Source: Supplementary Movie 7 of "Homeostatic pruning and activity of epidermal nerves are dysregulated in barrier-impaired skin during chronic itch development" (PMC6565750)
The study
The authors image the ear skin of living, anaesthetised mice to follow sensory nerve endings and keratinocyte tight junctions (TJs) in the epidermis. They compare control mice with Spade mice, in which a point mutation in Jak1 impairs the epidermal barrier and which develop itchy dermatitis.

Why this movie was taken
It is the Spade counterpart of a control-skin movie. The mouse is homozygous Spade, with ear skin at clinical score 1. ZO-1-Venus (green) is a TJ protein fused to a fluorescent protein and labels keratinocyte TJs; Nav1.8-tdTomato (red) labels sensory nerve fibres. Single panel: intravital confocal, seen from above as a projection of 20 µm depth, so structures at different depths are overlaid. The methods give one 3D stack every 6-10 min; the printed clock (h:mm:ss) runs from 0:00:00 to 3:50:00. Scale bar 20 µm.

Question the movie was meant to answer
What do nerve fibres and ZO-1-Venus-labelled junctions each do over several hours in Spade epidermis, and how do they behave where they meet?

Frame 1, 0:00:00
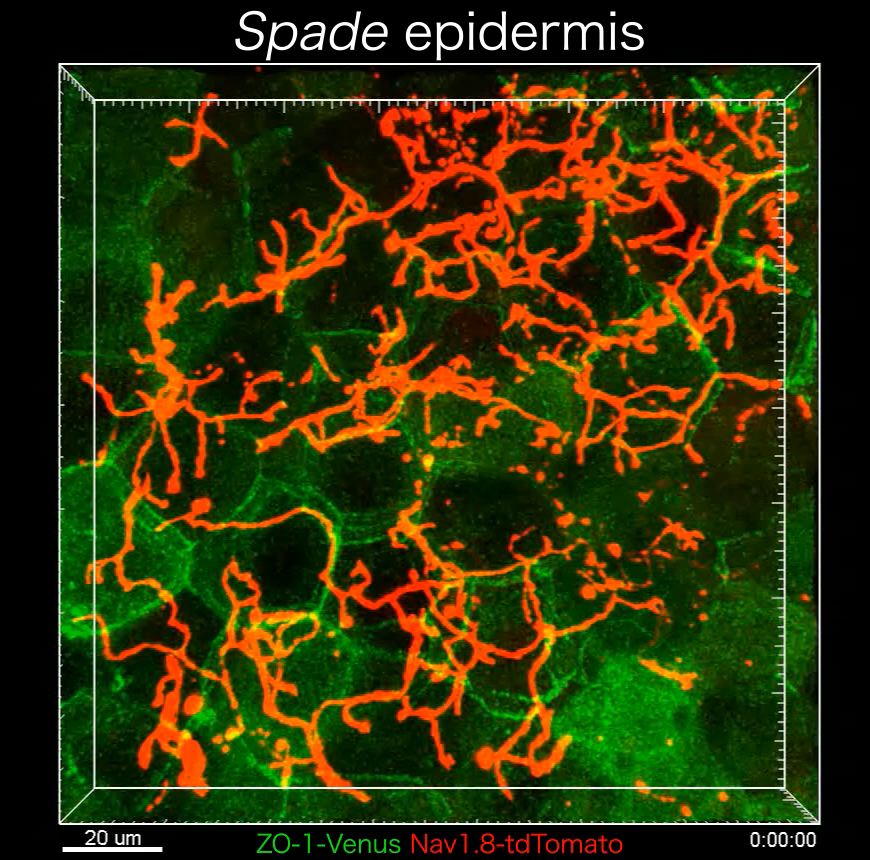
The sensory neurons whose Nav1.8-tdTomato endings fill this skin have their cell bodies far away in ganglia; their terminals climb between keratinocytes to detect noxious and itch stimuli. In the granular layer, keratinocytes are sealed edge to edge by tight junctions, which ZO-1-Venus outlines as polygons. In healthy epidermis, cells moving outward build new junctions beneath the old ones, so the barrier is renewed without opening, and nerve endings largely stay on its inner side. The terminals must therefore keep adjusting to a moving boundary. The movie asks whether they still do so when mutant Jak1 has weakened the barrier.

At the start, the endings form a dense, branched arbor, with some branches running along keratinocyte borders and others crossing cell faces. Beads and short pieces lie near the branches, especially within the upper arbor. They could be shed fragments of pruned endings, or varicosities and vertical branches whose connections are too thin or too steep to see. The junctions are uneven: a few cells have clear outlines, some doubled as if old and new junctions were stacked, while others show only partial borders or diffuse ZO-1. Nerve and ZO-1 overlap in places, but the depth projection cannot prove contact or crossing. A single frame cannot show whether fibres are growing or breaking.

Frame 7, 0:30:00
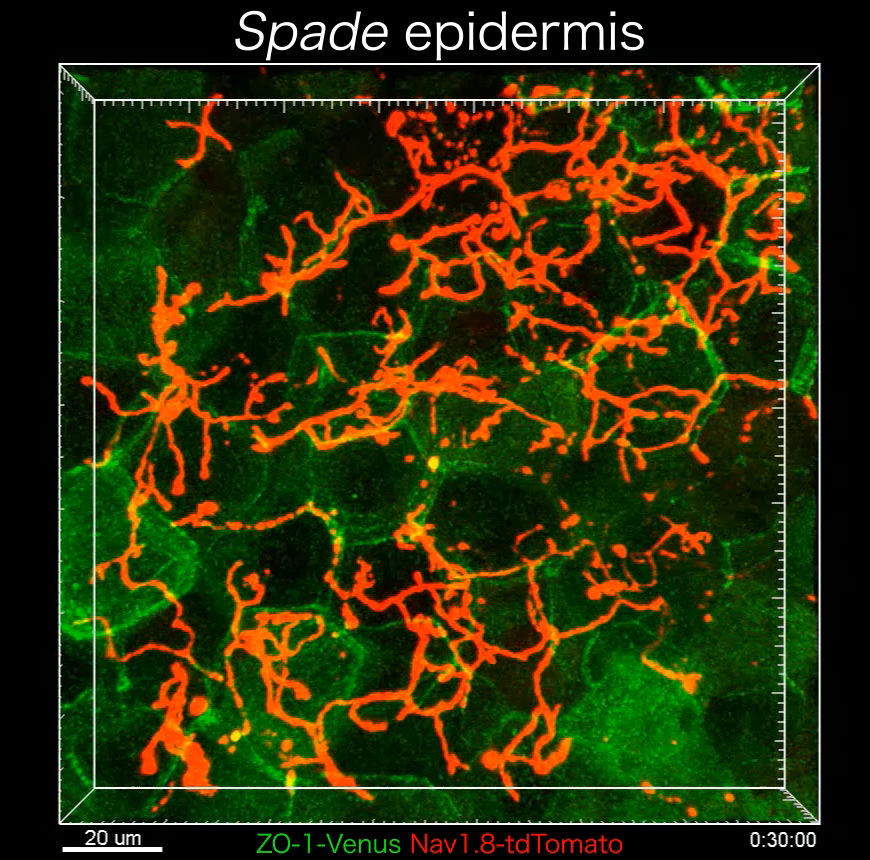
One sensory branch appears to begin local breakdown while most of the arbor holds its shape. The long fibre arching along keratinocyte borders, left of centre, is still largely smooth at 20 minutes, but by 30 minutes it is a row of beads with narrow or missing links. Nearby fibres stay continuous, which makes a general focus change unlikely. Beading along a whole stretch within about ten minutes probably reflects local cytoskeletal collapse, as in axon pruning elsewhere, but reversible swelling is also possible.

The keratinocyte junctions beside the arch change in the same interval. At 20 minutes several nested ZO-1 outlines surround the fibre; by 30 minutes the outer ones above it have almost gone, while the line that follows the fibre remains. In healthy epidermis a smaller junction forms beneath the old one before the old one disappears (PMC5127639), so this may be junction replacement coinciding with nerve breakdown. The projection cannot show whether they touch, or which change causes the other.

Some isolated pieces are still connected: toward the lower right, a thin process joins a seemingly separate segment to the branch above; it is faint from the start and only slightly clearer now.

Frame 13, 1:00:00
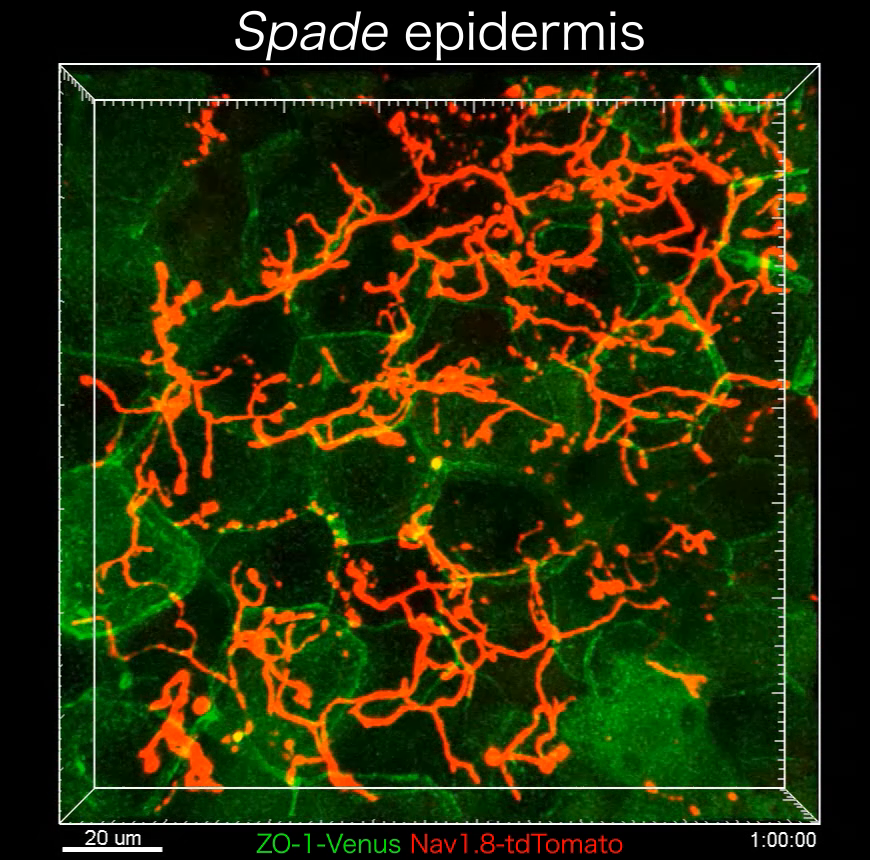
The breakdown of the arching sensory branch has gone further and not reversed, so transient swelling now looks unlikely and pruning more likely. Its right-hand part and descent, still partly continuous at 30 minutes, are now separated beads. A second ending, the small four-armed terminal at the upper left, kept its arms until about 50 minutes and then collapsed into a short, beaded remnant within one interval. Such a delay followed by rapid failure suggests a local, branch-by-branch trigger rather than a slow decline of the whole neuron. Losses elsewhere are small: the loose beads at the top of the upper arbor shrink, as debris would, while a process in that arbor lengthens by about 3 µm.

The keratinocytes around the arch have simplified their junctions. The three parallel ZO-1 lines to its right at 30 minutes are one sharp line from 40 minutes on, and bright ZO-1 gathers where the fibre descends. The arch therefore fragments while nested junctions reduce to the innermost one; a junction persists there, but whether it cut the fibre cannot be told from a projection.

The thin process at the lower right has faded to a trace, leaving its distal piece almost isolated.

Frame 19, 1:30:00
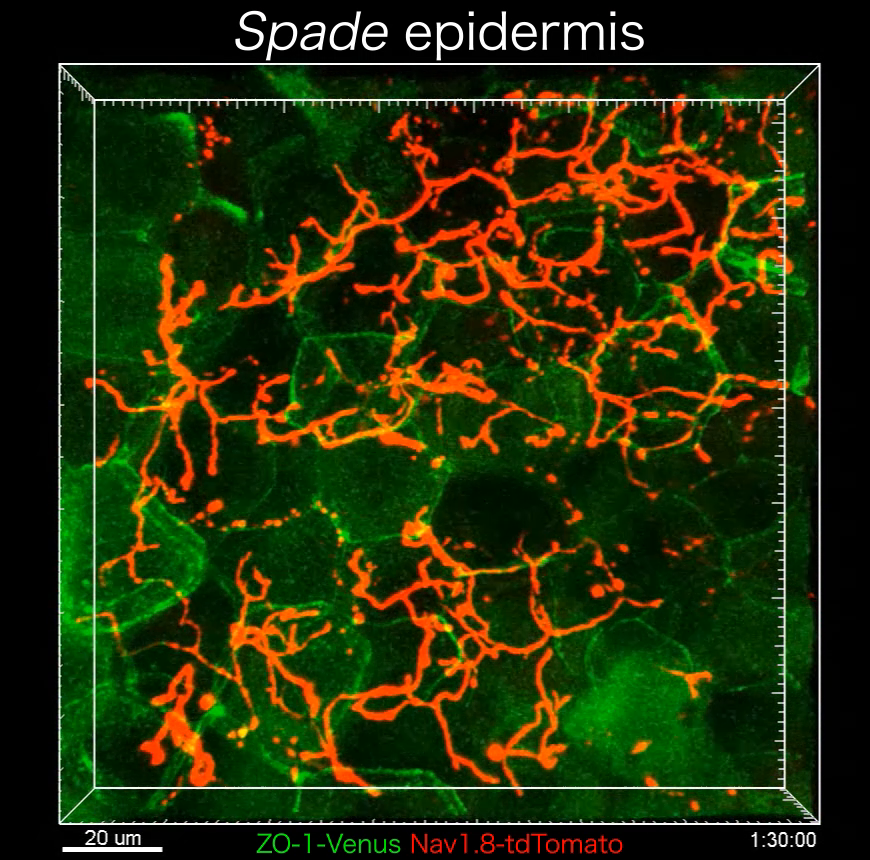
A keratinocyte junction is now replaced right where a nerve fibre lies, and the fibre survives. In the lower arbor, a horizontal fibre runs about 3 µm from a broad ZO-1 line at 1:00. That line fades, while a new, thinner one takes shape along the fibre itself, and by 1:30 it is the only one left. The fibre thins at 1:20 but is nearly continuous again at 1:30, so meeting a forming junction does not sever it here. The projection cannot show whether it passes through.

Other sensory endings fail one branch at a time. The small tangled terminal on the right, below the centre, loses most of its curled processes by 1:10, and only faint fragments remain at 1:30. A trunk in the lower-left arbor thins and parts, the left side of the central tangle breaks up, and the upper-left remnant separates into dots. Two blunt tips meanwhile lengthen by about 4 µm: one beneath the tangle, one beside the parting trunk. Arch beads shrink slowly; debris may be cleared by keratinocytes, or by Langerhans cells as in adult zebrafish skin (PMC10110399), neither labelled for this.

A ZO-1 border beside the upper-left remnant appears and brightens from 1:20, along with nearby diffuse ZO-1, while nerve signal falls across the field. The imaged depth may be shifting, so some fading need not be loss.

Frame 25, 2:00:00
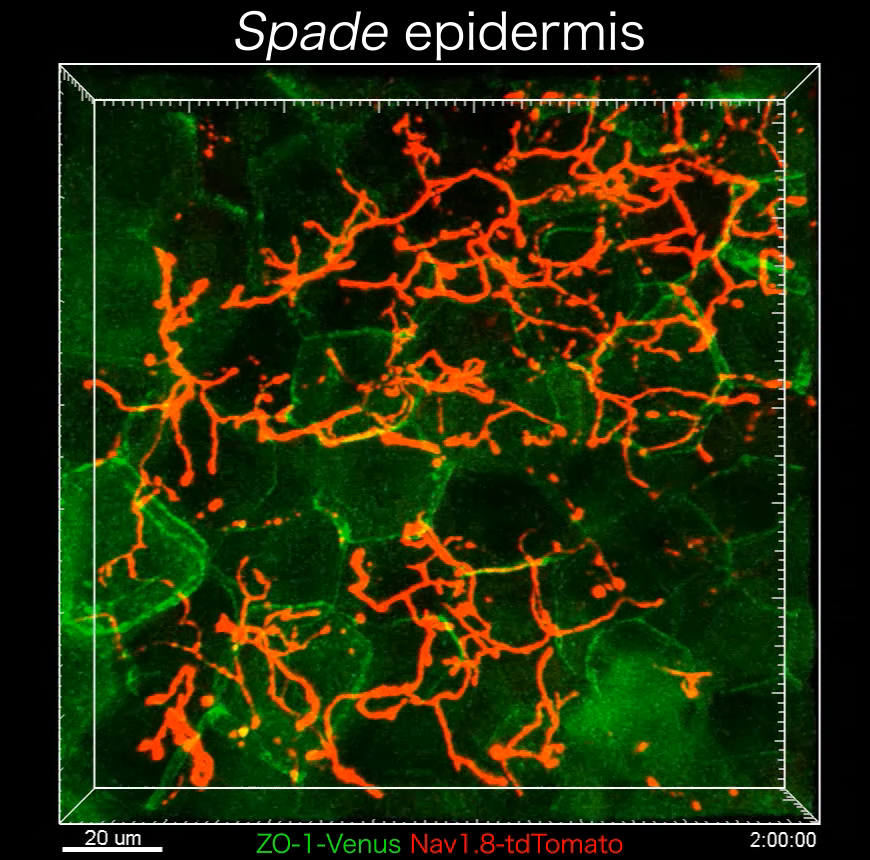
Sensory endings keep pruning and regrowing side by side, so this arbor is being remodelled rather than simply lost. The curled process left of centre thins at its neck to a beaded thread. Within the left-edge keratinocyte, a fibre loses tdTomato over a short stretch, while a ZO-1 line overlies the same path. Meanwhile, two tips near the centre lengthen by roughly 3 µm: one along the lower edge of the central tangle, the other just above that tangle. The horizontal lower-arbor fibre is fully continuous at 2:00 although the ZO-1 line along it has brightened by about half.

Debris clearance has progressed: most beads from the right end and descent of the broken arch are gone, while the ZO-1 border there remains and looks clearer. The junction therefore outlasts the fibre beside it, though the projection cannot show whether it cut that fibre.

The bright upper-left ZO-1 border dims after 1:50, together with nearby diffuse ZO-1. At the same moment the isolated lower-right terminal, nearly invisible at 1:40-1:50, returns, and the top-centre tip that looked beaded at 1:30 is continuous again. A shift in imaged depth explains this better than junction loss or regrowth, so a brief fade alone is not pruning.

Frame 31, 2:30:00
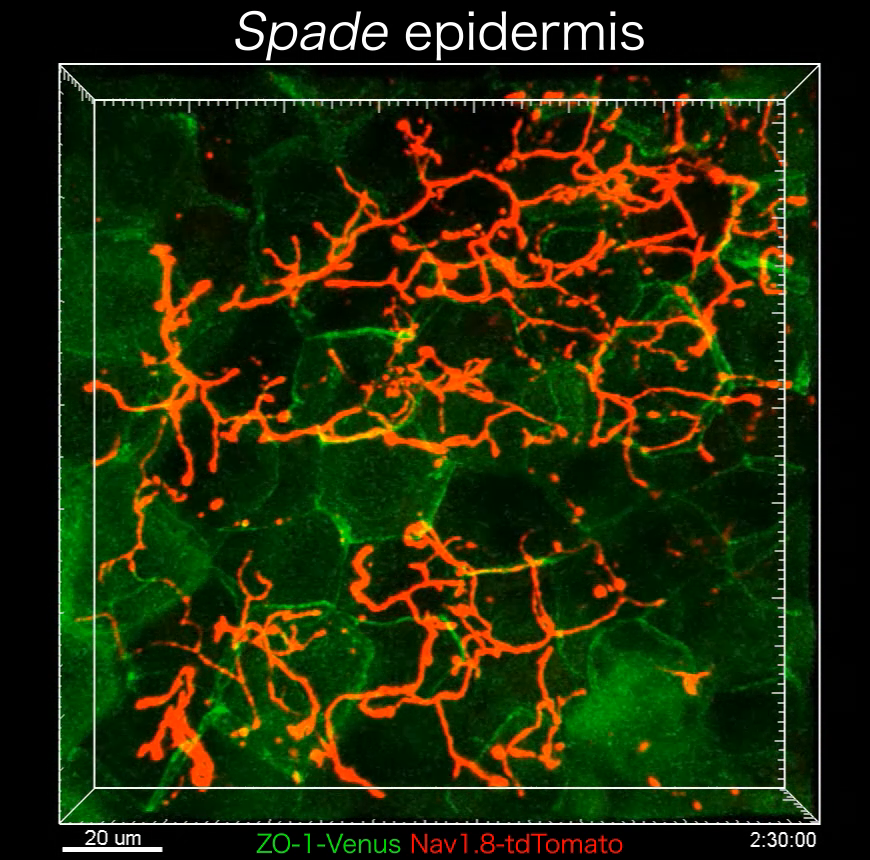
A keratinocyte at the left edge loses its ZO-1-marked junction belt, while most of the nerve crossing its projection remains. Its double outline is still strong at 2:10, dims by 2:20 and is nearly gone at 2:30. Borders of neighbouring cells persist, so a field-wide focus shift is unlikely. In healthy epidermis, doubled junctions precede loss of the outer one as the upper cell leaves the barrier (PMC5127639). Here both bright lines fade, but a finer ZO-1 line inside them remains, which fits a step of junction replacement; a barrier gap cannot be judged.

The nerve is not untouched. Where the fibre meets that finer line, a stretch of roughly 5 µm has lost nearly all its tdTomato, and a thread of ZO-1 now follows the same path, joining the two surviving ends. The fibre was already thinning there before the belt faded, so it has probably been interrupted locally, at a junction that stays rather than at the one that goes.

Elsewhere, endings keep remodelling: the process growing beneath the tangle meets a neighbouring branch and closes the gap in the long fibre, and the blunt tip below the centre curls into a hook. The tangle's left side becomes more beaded, the upper-left debris is nearly cleared, and the border above the tangle brightens, so ZO-1 is not falling everywhere.

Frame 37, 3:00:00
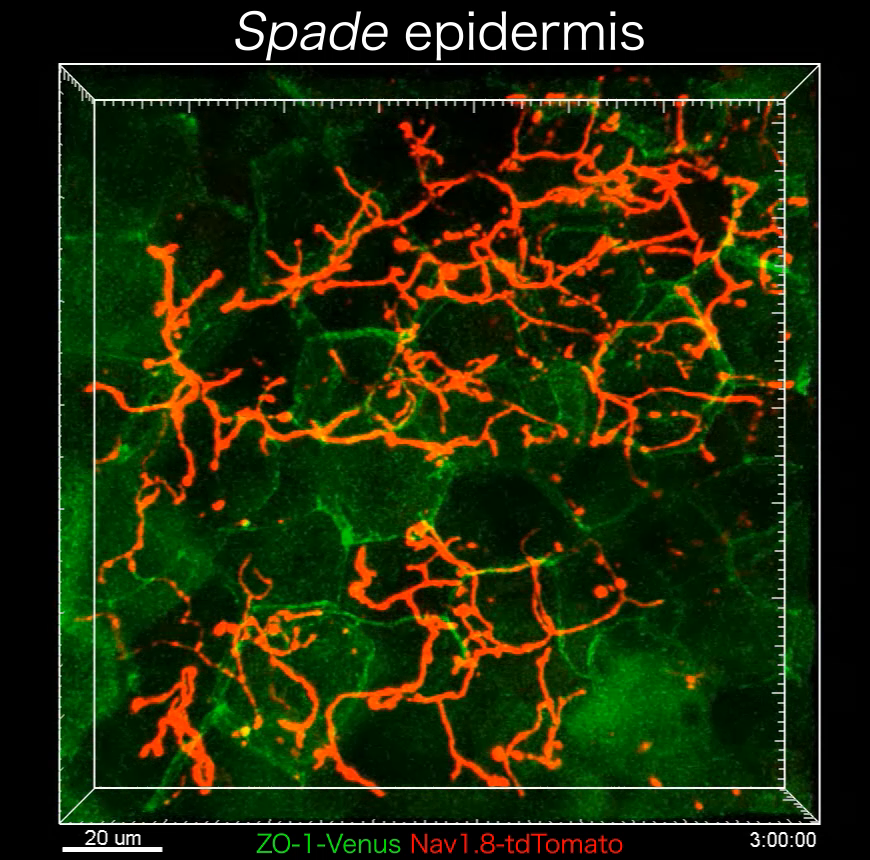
Sensory endings grow as well as fade while most of the arbor holds. The process above the central tangle, which has been advancing since the first half hour, reaches the left part of the upper arbor by 3:00 and appears to join it in projection. On the right, a fibre tip advances about 2 µm along a ZO-1 border, so overlapping a junction does not stop growth there. The left star-shaped ending extends one arm by roughly 2-3 µm.

Other endings weaken. The small isolated terminal at the lower right, over a keratinocyte with diffuse ZO-1, dims to a few dots, and an inner branch of the lower-left arbor becomes faint. Both had faded around 1:40-1:50 and come back, so degeneration is possible but a depth change is equally likely. The crown of the upper arch also starts to thin, and the central tangle splits into more separate pieces.

In the left-edge keratinocyte, the bright belt has not returned, but the fine ZO-1 lines left inside it become clearer and meet at a corner, as a smaller replacement junction would. The ZO-1 thread still fills the gap in the crossing nerve. ZO-1 weakens along the long fibre beneath the tangle, yet that fibre remains continuous.

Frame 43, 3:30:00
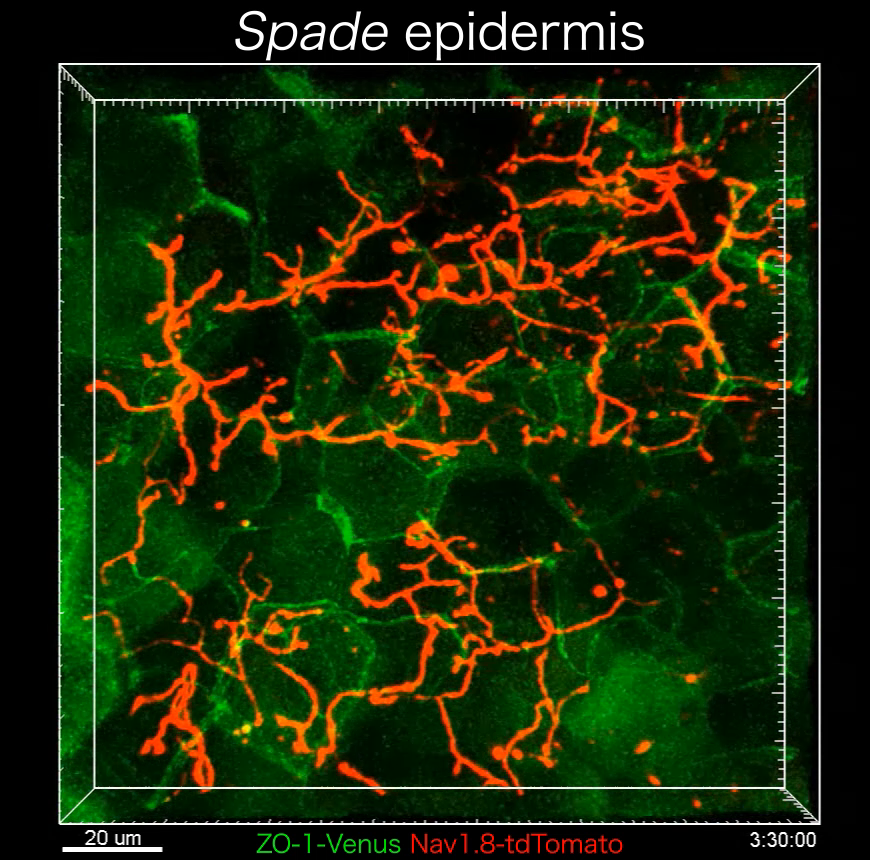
A spot of ZO-1 flares on a living nerve branch and vanishes without cutting it. At 3:10 bright ZO-1 coats the bend of the triangular branch right of the centre; it is almost gone at 3:20, and the branch stays continuous. Brief ZO-1 gathering on a fibre is thus not enough for pruning there.

Several other stretches drop out within half an hour. The arch in the upper arbor, above a ZO-1-poor keratinocyte, fades progressively and is almost gone at 3:30. It does so without obvious beads, so it may have thinned below detection or left the imaged depth. The upper-left ZO-1 border brightens again in the last interval, but the arch was already fading before that, and it stayed largely intact during the border's earlier brightening, so this shift alone is a weak explanation. Physical breakage fits better where the bottom fibre opens a gap by 3:20 with both sides still bright, and where the side branch rising from the right end of the long fibre largely disappears.

Nerve and junction still part company in both directions. In the tangle, the curved fibre along a ZO-1 outline fades to fragments while the outline stays, and the horizontal lower-arbor fibre thins on its persisting ZO-1 line without disappearing. On the right, the tip growing along a ZO-1 border advances another 3 µm or so.

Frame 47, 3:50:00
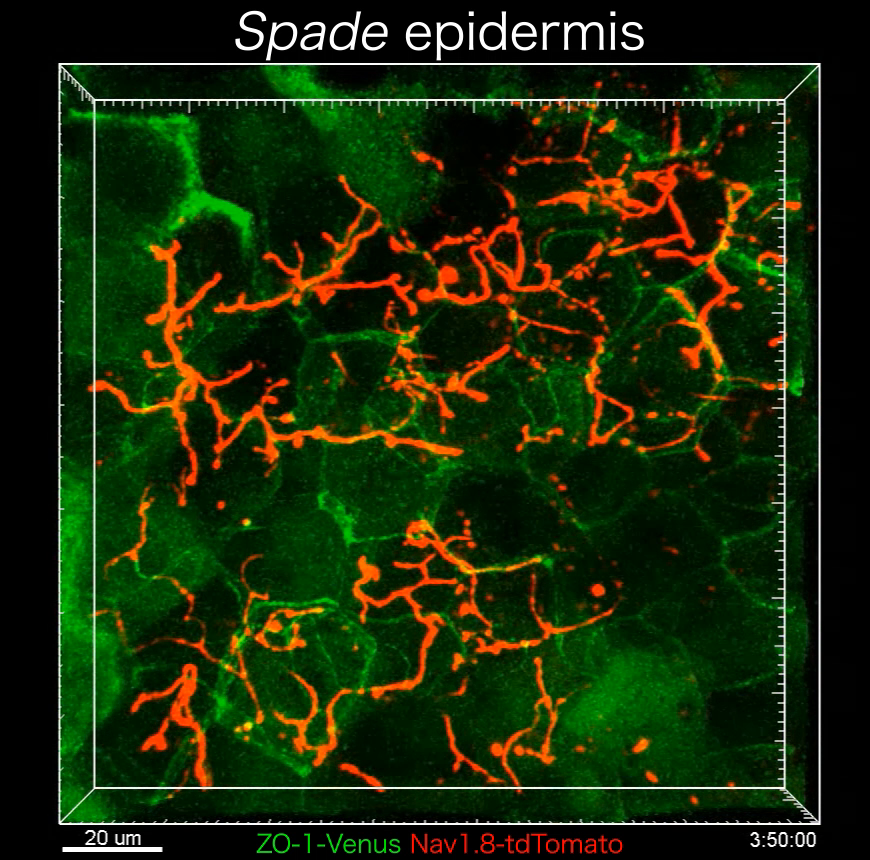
Sensory endings are still fading piecemeal at the end of the movie, while most keratinocyte outlines persist. The long fibre beneath the tangle loses its beaded right end by 3:40 and then stops bluntly, its main shaft intact, as expected for distal pruning or retraction. In the lower arbor, the thin outer loop on the right disappears and several links break into separate pieces. The horizontal fibre on its ZO-1 line is bright again along most of its length, but the downward branch that met it near a ZO-1-rich cell corner has lost its upper connection.

At the upper left, a ZO-1 border brightens and widens as diffuse ZO-1 spreads through the neighbouring area at the top. Area with bright nerve signal falls by about a sixth in these 20 minutes, in every quarter of the field and not mainly beside that border. A field-wide depth shift, as at 1:20-1:50, probably contributes, so dimming here is weak evidence for pruning; clean breaks between bright ends are better evidence.

Over nearly four hours, this Spade skin shows repeated branch loss with some local growth, amid cell-by-cell junction replacement. Some fibres fail beside persisting ZO-1, while another stays on a junction that formed along it; the projection cannot establish whether junctions cut the first or are crossed by the second.

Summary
Sensory neurons keep endings among keratinocytes whose ZO-1 junctions seal the granular layer and turn over as cells move outward, so the terminals must keep adjusting to a shifting boundary. In this Spade skin the arbor is remodelled branch by branch, with net loss. The long arching fibre is smooth at 0:20, beaded by 0:30, fragmented at 1:00 and largely cleared by 3:00. It breaks as the nested ZO-1 outlines around it reduce to one (0:20–0:40). The upper-left terminal collapses around 1:00 and the right-hand tangle by 1:30. Other endings grow: one process in the upper arbor lengthens from 0:00 to 3:00, and another beneath the central tangle extends from 1:00 and closes a gap by 2:30. Junctions are replaced cell by cell: a ZO-1 line gives way to a new one along a lower-arbor fibre (1:00–1:30), and a left-edge cell loses its doubled belt (2:10–2:30), leaving finer lines inside. Part of the late fading (3:00–3:50) is probably a shift in imaged depth, because a similar dip around 1:40–1:50 partly reversed.

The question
The movie answers this partly. Fibres bead, fragment and sometimes grow, while junctions mostly persist and turn over cell by cell (0:00, 1:00, 2:00, 3:50). Where the two meet, outcomes differ. The arch fragments as nested junctions simplify (0:20–1:00), and a fibre in the left-edge cell loses a short stretch where a fine ZO-1 line meets it (1:20–2:30). Yet the horizontal lower-arbor fibre stays after a new junction forms along it, thinning at times but still there at 3:50. A ZO-1 spot flares on another branch at 3:10 and is almost gone at 3:20 without cutting it. The supplement describes close-ups of these two fibres as one penetrating a tight junction without pruning and one carrying a transient ZO-1 accumulation; this projection alone cannot prove penetration. So pruning at junctions is compatible with the movie, and so is failure to prune. In the control close-up, many fibres bead as a new junction forms. The wider control movie loses about as much nerve signal (about 42% of bright area by 3:12, against 37% here by 3:10), so overall dimming, which may include bleaching, is not a Spade effect. One recording of each cannot assign the cause to Jak1.

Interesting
First, in the left-edge keratinocyte, a roughly 5 µm stretch of a crossing nerve loses its tdTomato while a thread of ZO-1 comes to lie along the same path. The new junction may have cut the fibre and sealed its track, or ZO-1 may have gathered on a thinned fibre. I am confident of the exchange of signals, not of the cause; 3D stacks with a membrane marker and a permeability tracer would help.

Second, one upper-arbor process extends toward the left arbor by roughly 15 µm between 0:00 and 3:00, about 5 µm per hour, and appears to meet it. Sprouting may offset pruning. I am fairly confident of growth, but not of contact; depth-resolved tracking and sparse multicolour labelling would test it.

Third, some branches stay intact for a long time, then fail within about 10 minutes while neighbours survive. This suggests a local trigger, perhaps calcium entry. The abruptness is clear; the cause is a guess, and laser damage is possible. Calcium imaging, SARM1 loss and lower laser exposure would help.

